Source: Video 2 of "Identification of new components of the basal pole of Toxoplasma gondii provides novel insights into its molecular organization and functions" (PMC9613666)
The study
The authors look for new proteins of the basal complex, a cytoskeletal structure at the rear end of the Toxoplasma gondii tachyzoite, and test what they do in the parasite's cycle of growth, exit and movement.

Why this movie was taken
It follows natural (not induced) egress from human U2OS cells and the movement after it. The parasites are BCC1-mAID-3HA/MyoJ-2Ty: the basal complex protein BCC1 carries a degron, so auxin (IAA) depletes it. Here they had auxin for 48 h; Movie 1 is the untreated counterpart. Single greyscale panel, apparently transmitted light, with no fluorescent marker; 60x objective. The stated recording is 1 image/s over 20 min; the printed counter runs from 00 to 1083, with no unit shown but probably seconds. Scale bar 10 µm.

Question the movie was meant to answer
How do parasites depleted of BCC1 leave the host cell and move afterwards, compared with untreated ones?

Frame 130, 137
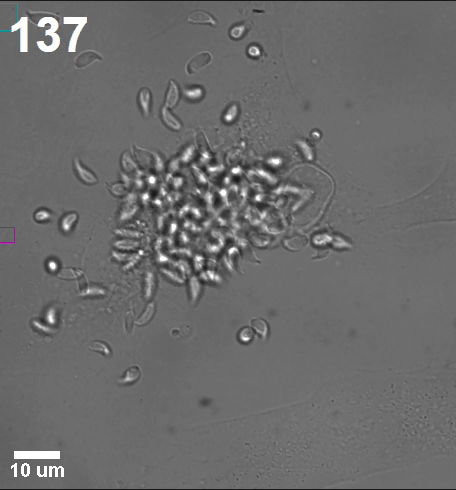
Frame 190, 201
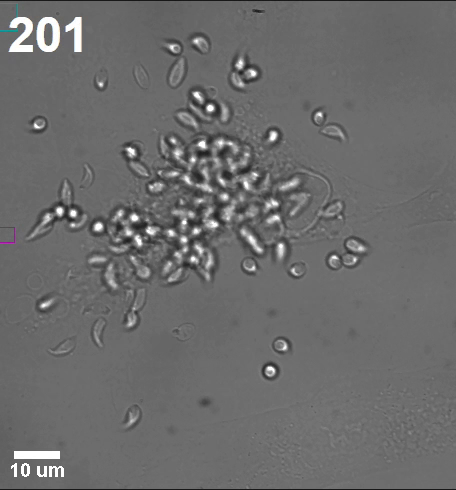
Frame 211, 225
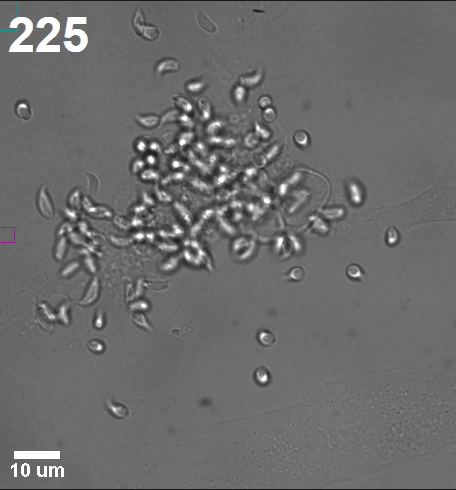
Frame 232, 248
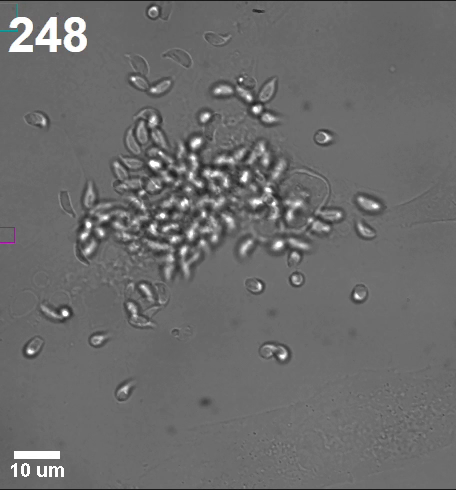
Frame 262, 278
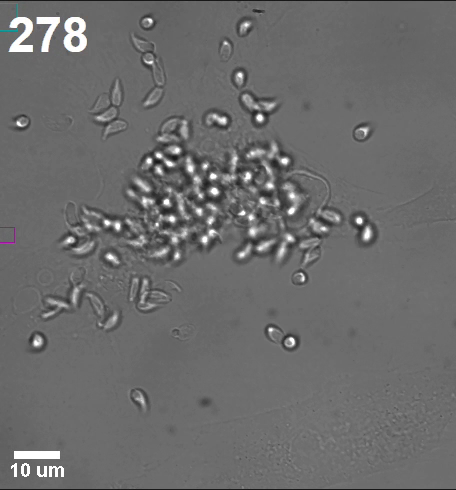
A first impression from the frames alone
Two parasites that met after egress come together again from 8 to 10 µm apart and then stay coupled to the end. Two single cells touch at about clock 130, stand about 8 to 10 µm apart near 216 to 225, meet again by 229 and remain close through about 850 more counter units of flipping, inside an area about 10 µm across. In many samples one cell is round and end-on while the other is a crescent. A link left from division is unlikely because they were separate first. Possible explanations are adhesion that can be remade, a thin membrane tether or shed trail between them, or two circling paths that overlap by chance. The return in one burst at about 1.6 µm/s, if the counter is in seconds, suits active gliding but does not exclude guidance along a trail.

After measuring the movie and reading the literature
Two freed parasites part, rejoin, and stay paired
In one movie, one pair of Toxoplasma parasites that had just left their host cell moved about 10 micrometres apart, came back together within seconds, and then stayed close, mostly touching at their blunt ends, for the remaining 14 minutes; why they did so is not known.

What cannot be decided comes first. This is one pair and one return event in one treated movie. There is no membrane label, so adhesion and tether cannot be told apart, and the untreated movie does not show that BCC1 loss matters.

The event itself is real. Tachyzoites twirl upright on the blunt basal pole, the end that joins siblings inside the vacuole (established). This pair touches at frame 125, parts by 183, reaches 10.6 µm at 203, and closes from 8.6 to 5.0 µm between 211 and 213. It then keeps a median 4.3 µm to the end, with no partner swap seen. Artefacts are excluded. One part of the first reading fails: both cells leave the same small cluster side by side, so they were not clearly separate first.

The contact has a form the first reader missed. Among 58 low-brightness frames with the cells together, blunt ends clearly meet in 42; 16 are unclear and none is clearly opposite. The frames are not independent and were scored unblinded. At frame 213, though, a narrow end leads.

Is it chance? Time-shifted tracks are always looser (95th percentile 8.8-10.8 µm against 6.35), but displacements correlate only 0.24, at the edge of the null, and blob splitting favours closeness. For couples 8-10.6 µm apart, a lasting pair object followed in 5 of 28 treated and 2 of 20 untreated cases. On viewing those hits, the same two cells stayed together in one of the five, this pair; the two untreated hits are one contact between two flat, still cells. Joining therefore happens in both movies. A second treated pair stays together from about 521 to 1009, without a seen separation.

I rate a loose blunt-end contact that can be remade at 40%, chance among poorly moving twirlers 30%, and a thin tether 25%. No thread is seen in the gap, but the control for seeing one was poor. Shared membrane is nearly excluded by the gap.

The source paper reports jerky twirling and shorter movement, no pairs, in text, Figures 6-8, S4 or S5. Figure 8B shows less connection in the vacuole after BCC1 loss, which speaks against a retained link. Related papers describe permanently conjoined parasites. What is left as new is a single parting and lasting return: a sound but small observation whose cause is open. A membrane label at full frame rate in many treated and untreated vacuoles would decide.

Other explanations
(1) Chance or ordinary crowding of two poorly motile, twirling cells, about 30%. FOR: the paper reports shorter movement and jerky stationary twirling; weak displacement correlation; lasting joining also in the untreated movie; selection of one pair. AGAINST: shift test; duration; a third cell nearby at 349-465 was not captured. (2) Thin continuous tether from the residual body, about 25%. FOR: common cluster; fine lines at another cell at frame 83; both centres move inward at return; blunt-end geometry. AGAINST: no line seen at 193-211 with 10x gain and no consistent ridge, though the positive control was only approximately placed, so a weak negative; vacuole connection falls from about 92% to about 24% on BCC1 loss, read off Figure 8B. (3) Shed trail guiding the return, under 5%: none visible. (4) Unfinished division with shared membrane: nearly excluded by the gap. (5) Splice, drift or focus artefact: excluded by checks.

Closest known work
Nearest: PMC9613666 (opened, the source): same movie, jerky twirling on the basal pole; left as new is only that one pair parted and rejoined and stayed blunt end to blunt end. PMC5477499 (opened, passages): MyoJ loss leaves the pole wide, and parasites must separate and seal at egress; no extracellular pairs in the passages. PMC9360017 (opened, passages): BCC1 in final constriction; BCC4 or MORN1 loss gives double-headed parasites conjoined at the basal end, which is permanent. PMC11377541 (opened, passages): conjoined twins in one membrane after DCS1 loss, also permanent. PMC9181098 (opened, passages): free tachyzoites twirl upright, posteriorly attached; torque frees them from the residual body. PMC5375643, PMC6372287 (opened, passages): basal links inside the vacuole, basal F-actin after egress. Abstract only: PMC11631758, PMC6147133.

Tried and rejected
First tracker jumped to the main mass after frame 445; rebuilt. Thread search by ridge strength: control position approximate, not used as proof of absence. Long-object lists (195 in Movie 2, 89 in Movie 1) differ in contrast and threshold, so not compared as rates; the longest Movie 1 entry (91-555) is, on viewing, two flat still cells with a third flipping beside them. Base-rate hits: 4 of 5 in Movie 2 are not the same two cells staying together, so the automated count overstates pairing. Posture anticorrelation not tested. Only every 2nd frame available, so the moment of re-contact is unresolved.

